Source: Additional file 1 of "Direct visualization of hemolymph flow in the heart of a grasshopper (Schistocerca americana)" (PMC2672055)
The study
The authors use synchrotron x-ray phase-contrast imaging (25 keV) to look through the opaque body of living male grasshoppers (Schistocerca americana) and study the heart, the hemolymph (insect blood) and the air-filled respiratory structures. In parts of the study, injected bubbles serve as tracer particles; the caption does not say whether this animal was injected.

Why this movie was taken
It is a view of the heart region in the 8th abdominal segment. Lateral view, dorsal up, anterior to the right; one greyscale panel, no dyes or colour markers. Contrast comes from differences in density, so edges of air-filled structures stand out, while hemolymph and soft tissue have similar density. The dorsal edge of the abdomen is at the top. Large circular structures are air sacs; two main tracheal tubes run horizontally at the bottom. Diagonal lines from upper left to lower right are margins of the Kapton tube holding the abdomen. Field of view about 1.3 × 0.9 mm; video at 30 frames per second. The printed clock runs from 18:43:38 to 18:43:42, about 4 s.

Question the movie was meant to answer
What can be seen of heart activity and of the respiratory structures in the intact animal, and how do any movements relate in direction and timing?

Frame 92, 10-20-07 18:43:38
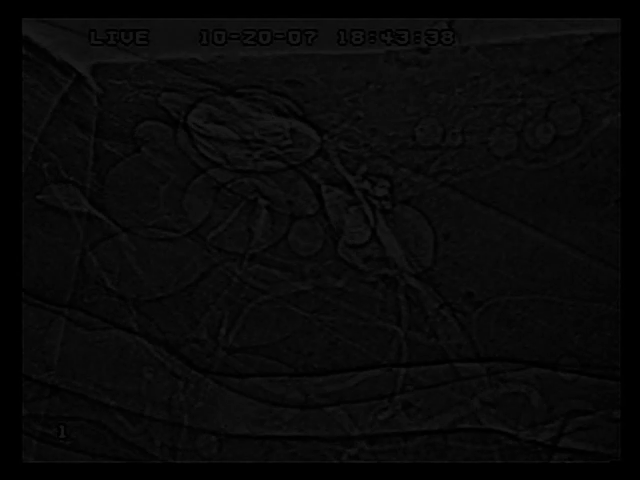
The grasshopper's heart is a muscular tube beneath the dorsal body wall. In insects generally, hemolymph enters it through valved ostia as it relaxes, and contraction drives the hemolymph along the vessel, usually toward the head. Oxygen travels separately, through air-filled tracheae, with compliant air sacs serving as bellows when abdominal muscles pump. Both systems share one hemocoel, so heart contraction can tug on neighbouring air sacs and tracheae through tissue attachments and hemolymph displacement, while abdominal pumping changes the pressure around the heart. The test is whether structures near the heart move rhythmically, in which direction, and whether the main tracheae move with them.

At this moment the respiratory system holds air: rounded sacs cluster beneath the dorsal wall, fine tracheae run among them, and two broad longitudinal trunks lie open below. The large dorsal oval is densely lined inside, probably a sac with a wrinkled, partly folded wall, though overlapping tracheae could look similar. The small round bodies farther anterior could pass for bubbles, but the title card calls this sequence heart flow without bubbles, so firm little air-filled structures are likelier. I cannot trace the heart wall with confidence, as expected where soft tissue and hemolymph have similar density, so its beat may have to be read from its air-filled neighbours. One frame cannot reveal the phase of heartbeat or ventilation; this is the reference position.

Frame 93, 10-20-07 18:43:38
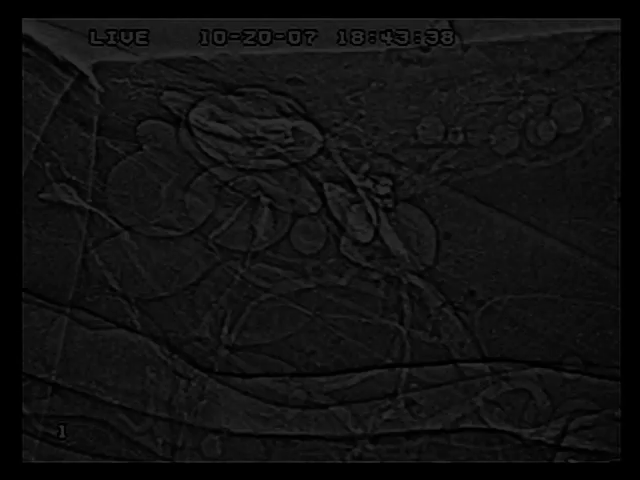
The whole visible part of the abdomen moves a short way forward and dorsally, by about 6 µm in one video frame. The folded sac, the small round sac below it, the notch in the dorsal wall and the anterior round bodies all take nearly the same step, and the longitudinal trunks slide forward by a similar amount. The margin of the holding tube stays still, so the animal itself is moving rather than the picture.

A step shared by cuticle, sacs and trunks points to movement of the segment as a whole, as abdominal shortening would produce. A heart stroke should instead displace tissue next to the heart relative to the cuticle, and no such difference is visible yet.

The folded sac keeps its size and wrinkles, so there is no clear sign of inflation or emptying; the overall brightening is an imaging change. A return stroke and repetition are needed before calling this ventilation.

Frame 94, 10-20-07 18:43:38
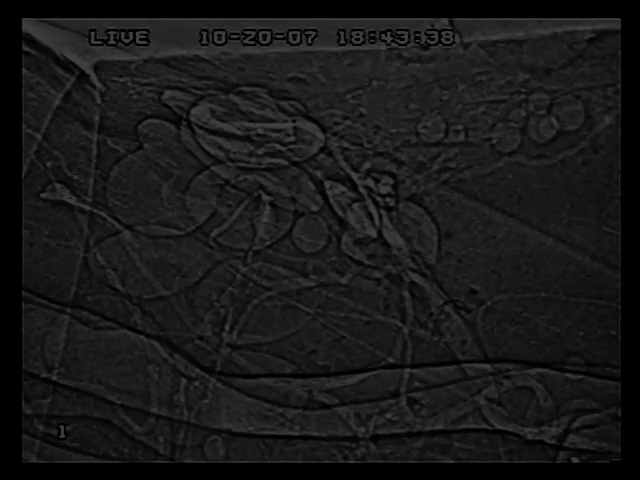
The forward and dorsal movement of the segment continues in the same direction but more slowly, so these two steps probably belong to one stroke. The folded sac and the small round sac below it advance only about 2–4 µm more and rise by a similar amount. The anterior round bodies and the notch in the dorsal wall keep pace with them, and the trunks shift forward with little dorsal movement.

Because cuticle, sacs and round bodies still travel together, abdominal shortening explains the movement better than a local heart tug. The sac outlines keep their size, so ventilation is not visibly filling or emptying them. The narrow sac anterior to the folded one remains crumpled and the forked structure near the posterior edge remains flat, which would fit an abdomen already near the end of an expiration.

Nothing near the heart moves separately from the body wall, and no return stroke has appeared, so rhythm and rate remain unknown.

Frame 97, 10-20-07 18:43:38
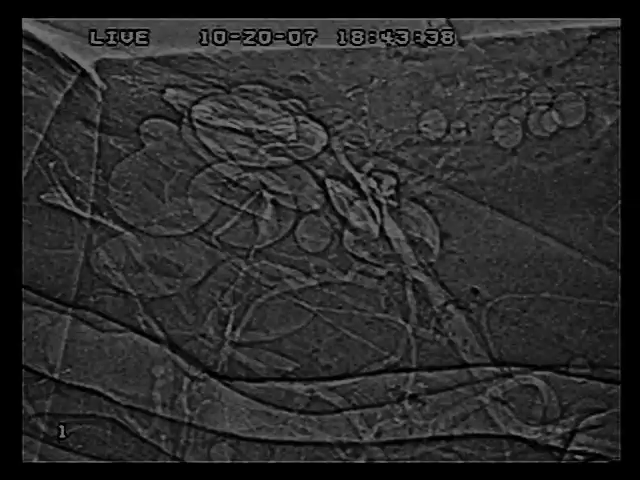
The forward and dorsal stroke reaches its end, and one fine trachea begins to move on its own. Over 0.1 s the folded sac, the small round sac and the notch in the dorsal wall advance only about 3–5 µm and rise 2–4 µm, so the segment is close to its forward limit. The upper trunk slides forward a little farther and its margin sinks by several µm.

Anterior to the sacs, a slender trachea lies just ventral to the small round bodies. In the last frame it starts to swing ventrally, by about 15 µm, while the round bodies just above it rise by 5–9 µm. That small separation is not shared by the cuticle, so something between them may be widening, possibly the heart or the sinus around it. One step is too little to decide.

The sacs keep their outlines apart from the narrow one, whose wall may be starting to unfold. The folded sac's creases look denser, but rising image contrast could explain that. There is still no return stroke of the body.

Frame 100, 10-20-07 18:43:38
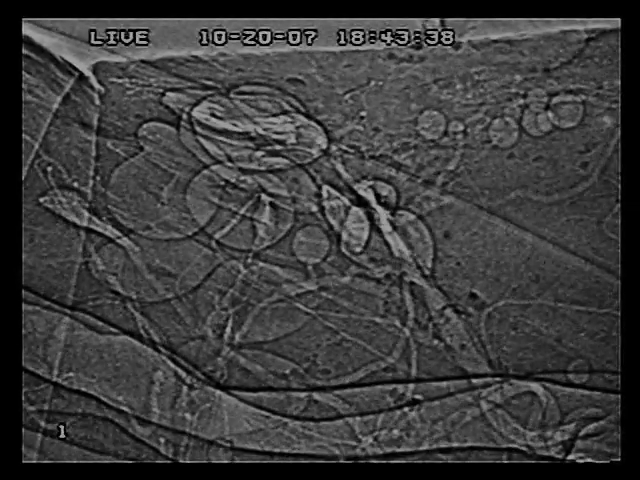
Several air sacs now open as the tracheal system reverses direction, most likely the filling phase of a ventilatory stroke. Within about 0.1 s, the crumpled narrow sac progressively smooths into an oval, the tangle beside it opens into a rounded sac, and the flattened forked structure near the posterior edge widens into a spindle. Rising contrast alone cannot produce these shape changes. The large folded sac keeps much of its creasing, while the small round sac below it keeps its size, so filling is uneven, as expected if folded walls open before taut ones stretch. The sacs and the dorsal notch shift back and ventrally by only about 5 µm, and the upper trunk's margins descend by roughly 15 µm. In grasshoppers generally, relaxing abdominal muscles lower hemocoel pressure and let sacs refill; that probably happens here, although the spiracles are not visible.

Meanwhile the slender trachea ventral to the anterior round bodies swings ventrally by a further 55 µm, about ten times as far as the round bodies move. Such local displacement cannot be abdominal lengthening. It may be the floor of the heart or of its surrounding sinus descending as the heart fills, but only repetition would show a beat.

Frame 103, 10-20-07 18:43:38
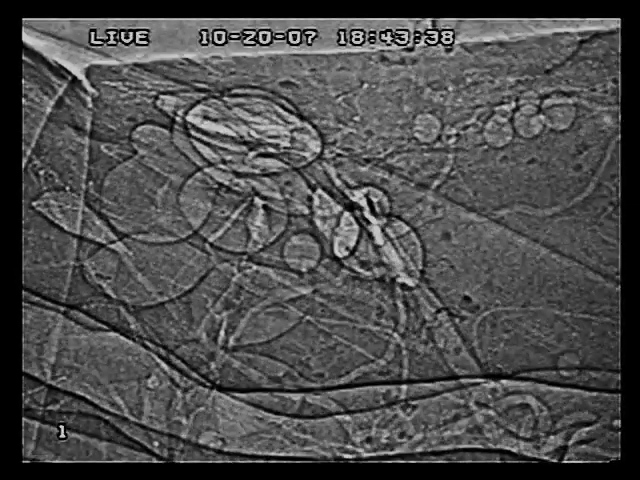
The respiratory system is still filling, and the backward movement now spreads through the segment, as expected if the abdomen lengthens during inspiration. The posterior spindle-shaped sac widens further, and the rounded sac just anterior and ventral to the folded sac loses its crinkled edge and becomes a smooth-walled bulb. The large folded sac keeps its creases and the small round sac its size, so compliance still looks uneven.

Most structures drift backward by about 13–17 µm and ventrally by 4–7 µm within 0.1 s, including the anterior round bodies, the folded sac and the posterior notch in the dorsal wall. The holding tube's margin shifts by a matching amount, so the animal is probably carrying its tube, or being carried by it. That shared drift alone cannot open the sacs.

The slender trachea beneath the round bodies completes its ventral swing, now about 100 µm below where it began, and slows to a stop. The round bodies do not swell, so the space between them and the trachea has widened. Filling of the heart fits, with the beat still to be proved by a return.

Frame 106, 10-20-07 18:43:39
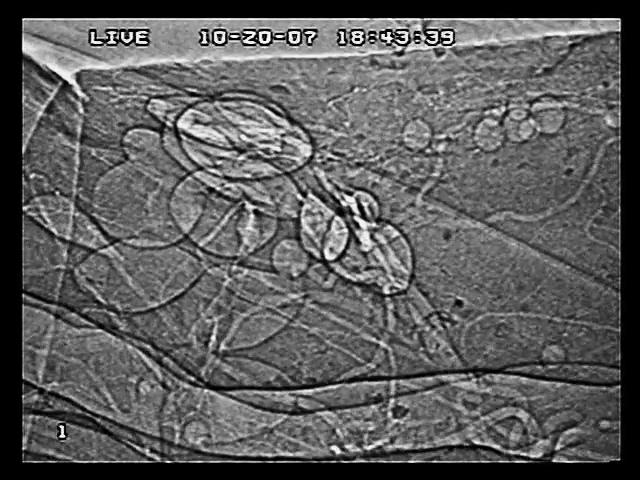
The respiratory system continues to fill over about 0.1 s, and the small anterior sacs now take up most of the visible change. The narrow leaf-shaped sac broadens steadily until it closely abuts its oval neighbour, the bulb beside them becomes rounder, and the pointed sac near the posterior edge swells and blunts. The folded sac keeps its size and most of its creases, so its wall has still not been drawn taut.

The dorsal wall's notch, folded sac and anterior round bodies all move backward by about 20 µm and ventrally by about 10 µm. The tube margin shifts in the same sense, so part of this is animal and tube moving together, added to any abdominal lengthening. The anterior part of the upper trunk and a small round body beside it rise by roughly 10–15 µm against that trend, so deep and dorsal tissues converge slightly; lengthening with flattening, or body rotation, could explain it.

The slender trachea beneath the round bodies holds its ventral position, neither following the filling sacs nor returning. If it marks the floor of the heart region, that region is resting in its widened state while ventilation goes on around it.

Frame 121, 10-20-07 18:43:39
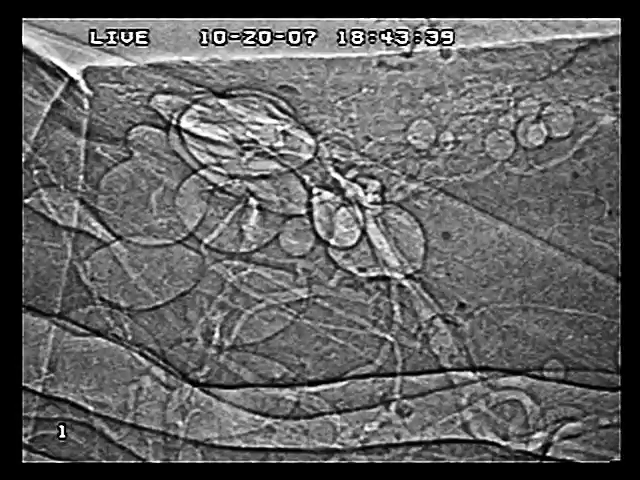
The heart region probably contracts while the respiratory system is between strokes. The slender trachea beneath the anterior round bodies springs dorsally by about 100 µm in 0.15 s, undoing its earlier ventral swing, then stays up. As it rises, the middle round bodies dip 15–25 µm relative to the cuticle, so the space between them narrows from both sides, as a contracting tube would. The sacs are open and barely changing during this snap, so ventilation does not drive it.

The folded sac and the dorsal notch first finish their backward drift, by roughly 20 µm, then run forward past where they started this interval. On this return the small round sac and folded sac rise by about 15–20 µm, while the main trunk shifts less, so the tissues shear. The tube margin follows this first forward run, so it is not abdominal shortening alone.

Gas loss begins unevenly. The spindle-shaped posterior sac narrows, as expected if rising hemocoel pressure squeezes compliant sacs first. The bulb stays open and the small round sac keeps its size. The leaf-shaped sac and its oval neighbour mainly overlap more, probably by sliding or turning. The first forward-dorsal stroke was probably expiratory too, since the same direction returns here as a sac narrows.

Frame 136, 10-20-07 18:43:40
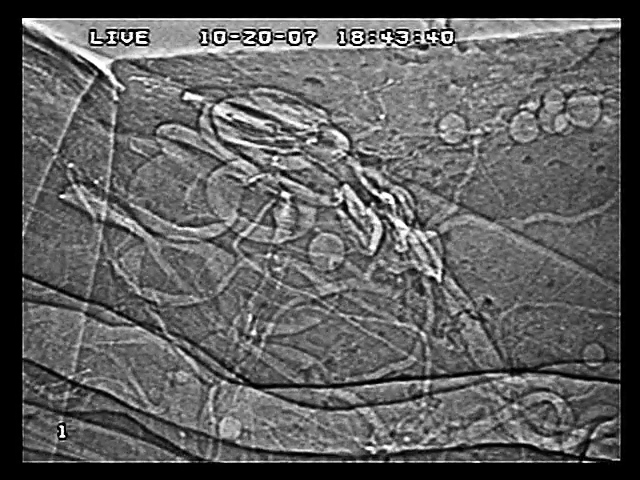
The grasshopper completes a strong expiratory stroke, and the compliant air sacs empty almost together. The bulb, which stayed open in the last interval, crumples into a narrow ribbon along with the leaf-shaped sac and its oval neighbour. The posterior spindle flattens, the rounded sacs near it lose much of their fullness, and the folded sac caves in along its dorsal side. Most of this collapse takes about 0.2 s, after which the sacs stay largely flattened for almost 0.2 s, probably while abdominal muscles keep hemocoel pressure high.

The dorsal notch and anterior round bodies slide forward by about 60–70 µm and then nearly stop. The tube margin hardly moves, so this is the animal's own shortening, and it runs slightly ahead of the collapse. The longitudinal trunks remain open, as expected if cuticular taenidia stiffen them.

The heart region probably refills during the same stroke: the slender trachea again swings ventrally, by about 115 µm, starting some 0.87 s after its previous descent began. That repetition makes a heartbeat the best explanation. The small round sac moves forward and slightly dorsally, and it and the anterior round bodies stay circular. They must resist squeezing far better than the soft sacs, whether by stiff walls or surface tension.

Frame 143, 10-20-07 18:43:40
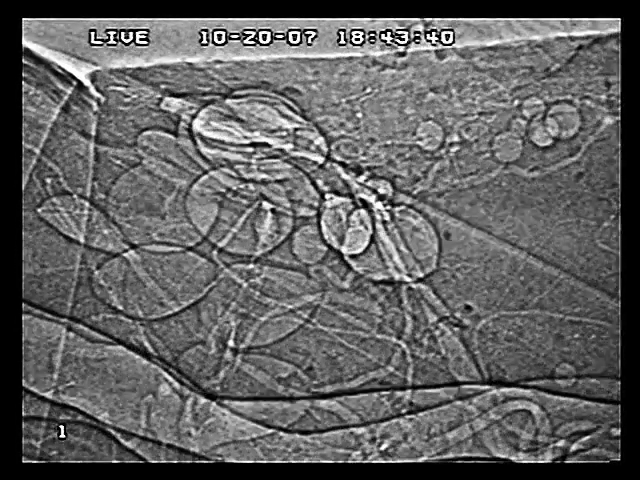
The respiratory system refills in a second inspiratory stroke, so the pumping is now seen to repeat, and the flattened sacs were folded rather than damaged. The posterior spindle and the leaf-shaped sac open first, then the bulb springs into a broad oval; the sacs near them round out almost together. Most opening takes about 0.15 s, as expected if falling hemocoel pressure lets folded, low-stiffness walls unfold. The folded sac also becomes fuller this time, though several creases persist.

The dorsal notch and anterior round bodies slide backward by roughly 40–50 µm and are still drifting after most of the opening is done. Sac filling and abdominal lengthening therefore overlap but do not match exactly.

The heart region contracts for the second time. The slender trachea beneath the round bodies snaps dorsally by about 105 µm in some 0.15 s, 0.88 s after its previous snap, and one round body sinks nearly 20 µm farther than the cuticle, toward the trachea. Narrowing from both sides again fits systole. This beat falls during sac filling, whereas the last fell while the sacs were already full, so heart and ventilation are not simply locked together.

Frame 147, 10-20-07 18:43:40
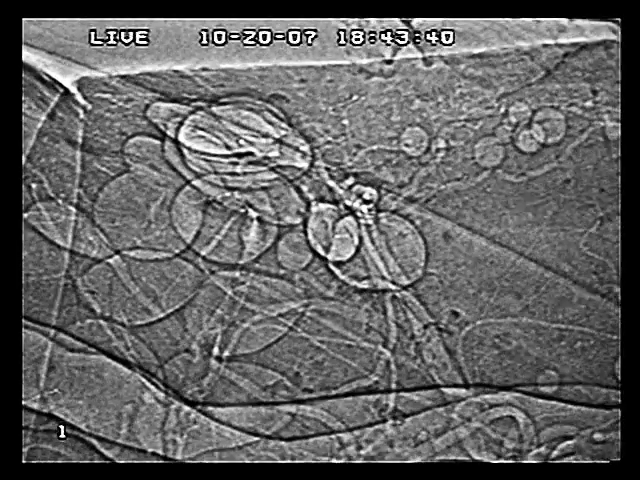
The grasshopper enters the late part of this inspiration: most air sacs are already open, so the abdomen is now mainly lengthening while the last folded walls spread. The clearest filling is around the large folded sac, where a pinched posterior fold widens into a broad loop over about 0.13 s. The outer contours separate from the creased core, probably because overlapping sac walls are unfolding at different pressures. The bulb and the rounded posterior sacs become only slightly fuller, as expected once walls approach their resting shape.

The dorsal notch, folded sac and anterior round bodies drift backward together by about 30 µm and ventrally by roughly 12–17 µm. The longitudinal trunk's bend travels with them. This nearly shared motion suggests transport of the whole segment, with the tube following part of the way.

The heart region probably stays contracted: the slender trachea holds its raised position just beneath the round bodies throughout this drift and moves with them. The round bodies keep their size and spacing, so no separate hemolymph flow can be distinguished between beats.

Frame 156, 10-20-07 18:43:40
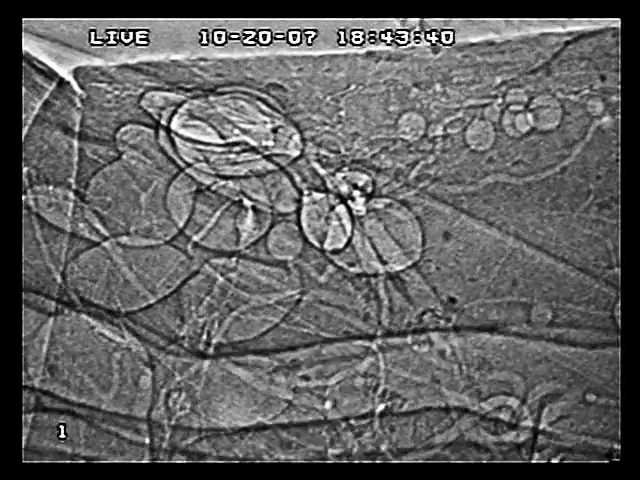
The main tracheal trunk is now driven dorsally while the air sacs stay open, so the viscera move without the sacs emptying. Its upper margin rises by about 80–105 µm, slowly at first and then steeply over the last 0.15 s. The bulb, folded sac and dorsal notch rise only about 25 µm, and the tube margin rises with them, so that part is the whole animal shifting in its holder. The remaining 60–80 µm belongs to the viscera. The trunk margin crosses fine tracheae that were clear of it, so these tissues are sliding past one another, probably at different depths.

Dorsoventral abdominal compression could push the trunk up from below. In the locust Schistocerca gregaria, abdominal pumping can occur without CO2 release (PMC6465363), so gas could stay trapped in the sacs, but the spiracles are not visible here. A gut contraction or body roll is also possible.

The heart region probably begins to fill again: the slender trachea beneath the round bodies leaves its raised position and descends about 30 µm relative to them, more slowly than in its two earlier descents. The rising viscera may be resisting it from below.

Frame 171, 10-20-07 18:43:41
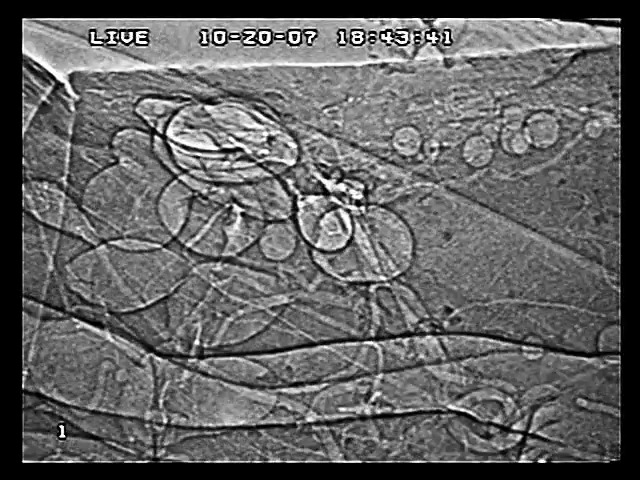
The tracheal system keeps its gas while the viscera first rise slightly further and then fall back, so this movement looks less like expiration. The main trunk's dorsal lift ends early and reverses. Over roughly the last 0.3–0.4 s its upper margin sinks and its posterior bend slides backward by about 100 µm, while a small round body beside it drops about 75 µm overall. The folded sac edges forward by about 15 µm, then backward by about 25 µm.

The bulb, folded sac and posterior sacs stay open. Only the small loop dorsal to the bulb flattens late, through local squeezing, refolding or changed overlap. The dorsal wall descends more anteriorly than posteriorly, and the anterior round bodies follow it ventrally by about 25–35 µm. This suggests slight body tilting, with deeper viscera, possibly gut, sliding separately.

The heart region completes a third cycle with the sacs open throughout. The slender trachea reaches its ventral limit after only 60–70 µm, against 100–130 µm before, then snaps dorsally on schedule, about 0.87 s after the last snap. The lifted viscera probably limited filling without delaying contraction, as expected if the heart keeps its own rhythm.

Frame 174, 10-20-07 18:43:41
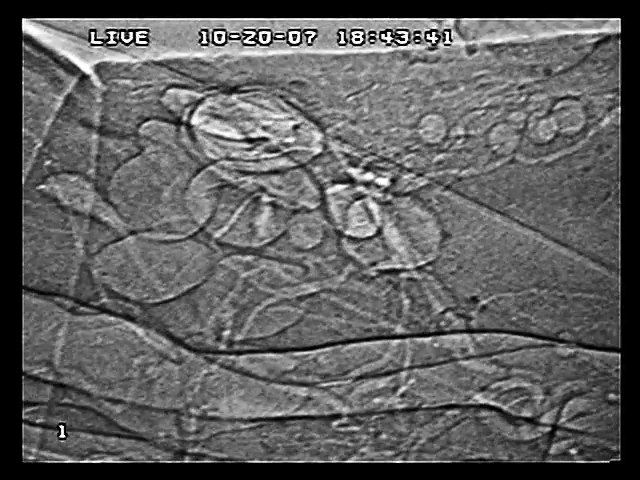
The abdomen begins another fast forward stroke, probably the start of expiration, and movement leads emptying. Over about 0.1 s the folded sac advances roughly 50–55 µm and rises about 20–25 µm, slowly at first and then accelerating. The dorsal notch and anterior round bodies follow a similar path, while the tube margin stays put, so the animal itself is moving.

The sacs are still open, but their walls are losing tension: the oval sac overlapping the bulb flattens along its ventral edge, the sac below the folded one puckers at its anteroventral margin, and the bulb shrinks slightly. Rising hemocoel pressure would buckle soft walls this way before much gas leaves, although tilting could alter some outlines.

The main trunk's bend slides forward about 75 µm with little dorsoventral movement, so the deeper viscera join this stroke. The slender trachea stays raised beneath the round bodies and is carried along with them, so the heart region probably holds its contraction while the abdomen starts to shorten. The round bodies keep their size.

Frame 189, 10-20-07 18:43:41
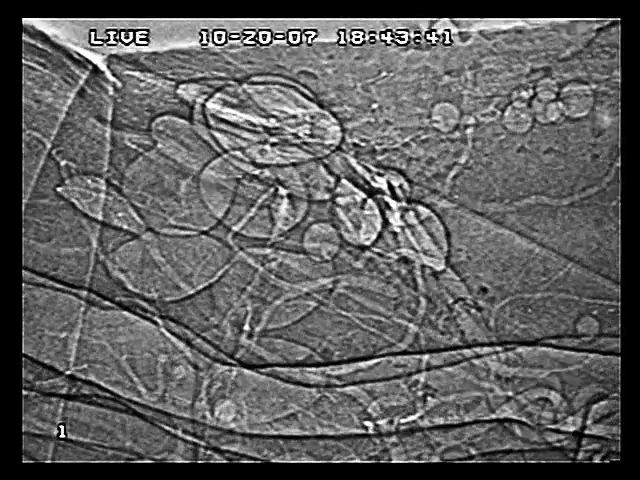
The grasshopper completes a whole pumping cycle in about half a second, expelling gas and then refilling. Over the first 0.2 s or so, the bulb and its oval neighbour crumple into ribbons, the posterior spindle flattens, and the folded sac's dorsal side caves in, so even this creased sac is compliant under a strong squeeze.

The dorsal notch moves forward roughly 50 µm, then nearly stops. The oval and folded sacs start reopening while it is still near that forward limit, and only afterwards does it drift back about 25 µm. Filling therefore leads visible lengthening, probably because soft walls unfold as soon as hemocoel pressure falls, whereas the body wall recoils more slowly. The bulb is still narrower than before, so refilling is incomplete.

The heart region probably fills a fourth time. The slender trachea starts to descend about 0.1 s after the interval begins, drops some 105 µm in 0.25 s and stays down, back to its full excursion now that the viscera no longer crowd it. Its descent overlaps the collapse, but an earlier one came as sacs were opening, so squeezing does not explain it. The small round body beneath the folded sac stays circular at peak collapse, so it resists compression far better than the soft sacs.

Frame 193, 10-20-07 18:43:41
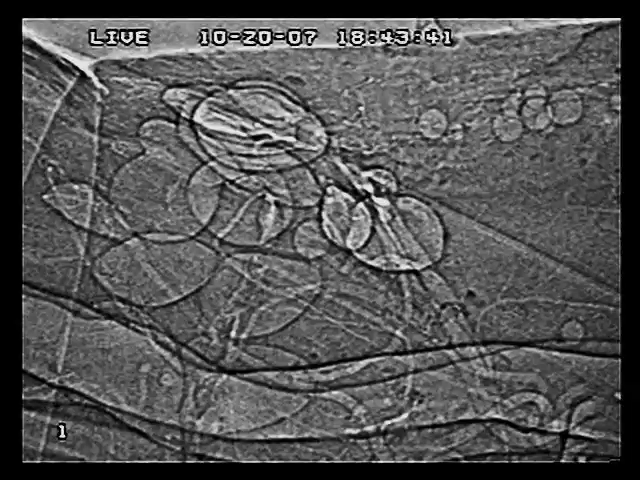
The second half of this inspiration completes the unfinished refilling: the bulb, the last sac to reopen, springs from a narrow, creased pouch into a broad, smooth-edged oval. Most of its widening takes well under 0.1 s, as expected if a buckled wall unfolds abruptly once falling hemocoel pressure lets air in. The rounded sac near the trunk gains a cleaner oval outline. The large folded sac barely enlarges, but its creases straighten into long, parallel folds, probably because the wall is being drawn lengthwise.

Meanwhile the dorsal notch, folded sac and anterior round bodies travel steadily backward by about 25–30 µm and ventrally by roughly 10–15 µm, consistent with continuing abdominal lengthening. The main trunk's bend slides back farther, by about 50 µm, so deeper tissues still shear past the dorsal wall.

The bulb's abrupt opening against this smooth drift supports the view that wall stiffness, as well as abdominal motion, sets filling time. The heart region's fourth contraction also begins here: the slender trachea beneath the round bodies lifts slowly, then accelerates, rising about 50 µm, on the 0.88 s schedule of its earlier snaps.

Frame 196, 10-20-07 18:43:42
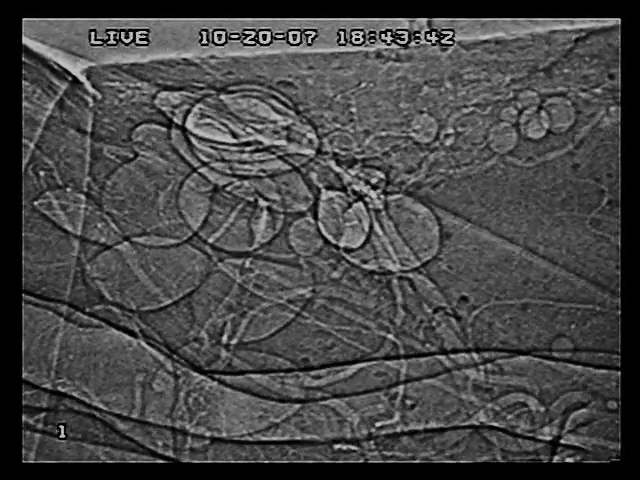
The tracheal system reaches the end of this inspiration. The air sacs are already open, and the abdomen is coasting to a stop. Over about 0.1 s the dorsal notch, folded sac and anterior round bodies drift backward by roughly 15–20 µm and ventrally by about 10 µm. Most of that comes early, and the last step is nearly still. The bulb, posterior spindle and rounded sacs keep close to the same size, as expected if gas inside and hemocoel pressure outside are nearing balance.

The heart region finishes its contraction as the body slows. The slender trachea rises the remaining 45 µm and settles just beneath the round bodies, and one of these sinks about 15 µm farther than the cuticle, again closing the space from both sides.

Deeper tissues still move on their own: the anterior part of the main trunk sinks about 20–25 µm, and the small round body beside it drops about 35 µm without changing size. Sliding gut or displaced hemolymph could do this. Thin strands anterior to the bulb become easier to trace, probably fine tracheae resolved better as motion slows rather than newly filled.

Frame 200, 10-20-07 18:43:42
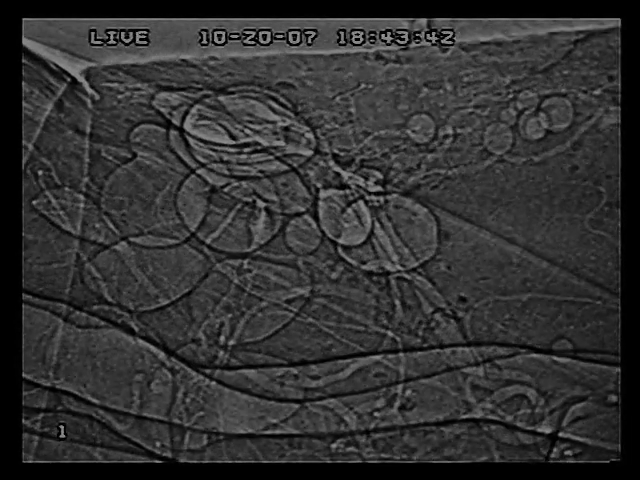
The air sacs stay filled while the deeper tissue begins to move dorsally, so the respiratory system appears to be in a brief end-inspiratory pause. The bulb, posterior spindle and rounded sacs hold their outlines, and the folded sac keeps its creases. It drifts backward by less than 5 µm along with the anterior round bodies, probably the last of the abdominal lengthening.

The heart region is paused too, in the opposite sense: the slender trachea stays raised beneath the round bodies, as on the earlier plateaus between a contraction and the next filling.

The main trunk reverses its recent sinking: its upper margin rises by roughly 10–15 µm over about 0.13 s, and the fine arched trachea just above it lifts by about 10 µm. The small round body beside the trunk hardly moves, so the margin slides across it, again suggesting tissues at different depths. A larger trunk lift also followed the earlier inspiration while sacs stayed open. This may be the start of a similar lift, perhaps from gut movement or ventral abdominal muscle, but it is too small to tell. The general dimming is an imaging change, not gas loss.

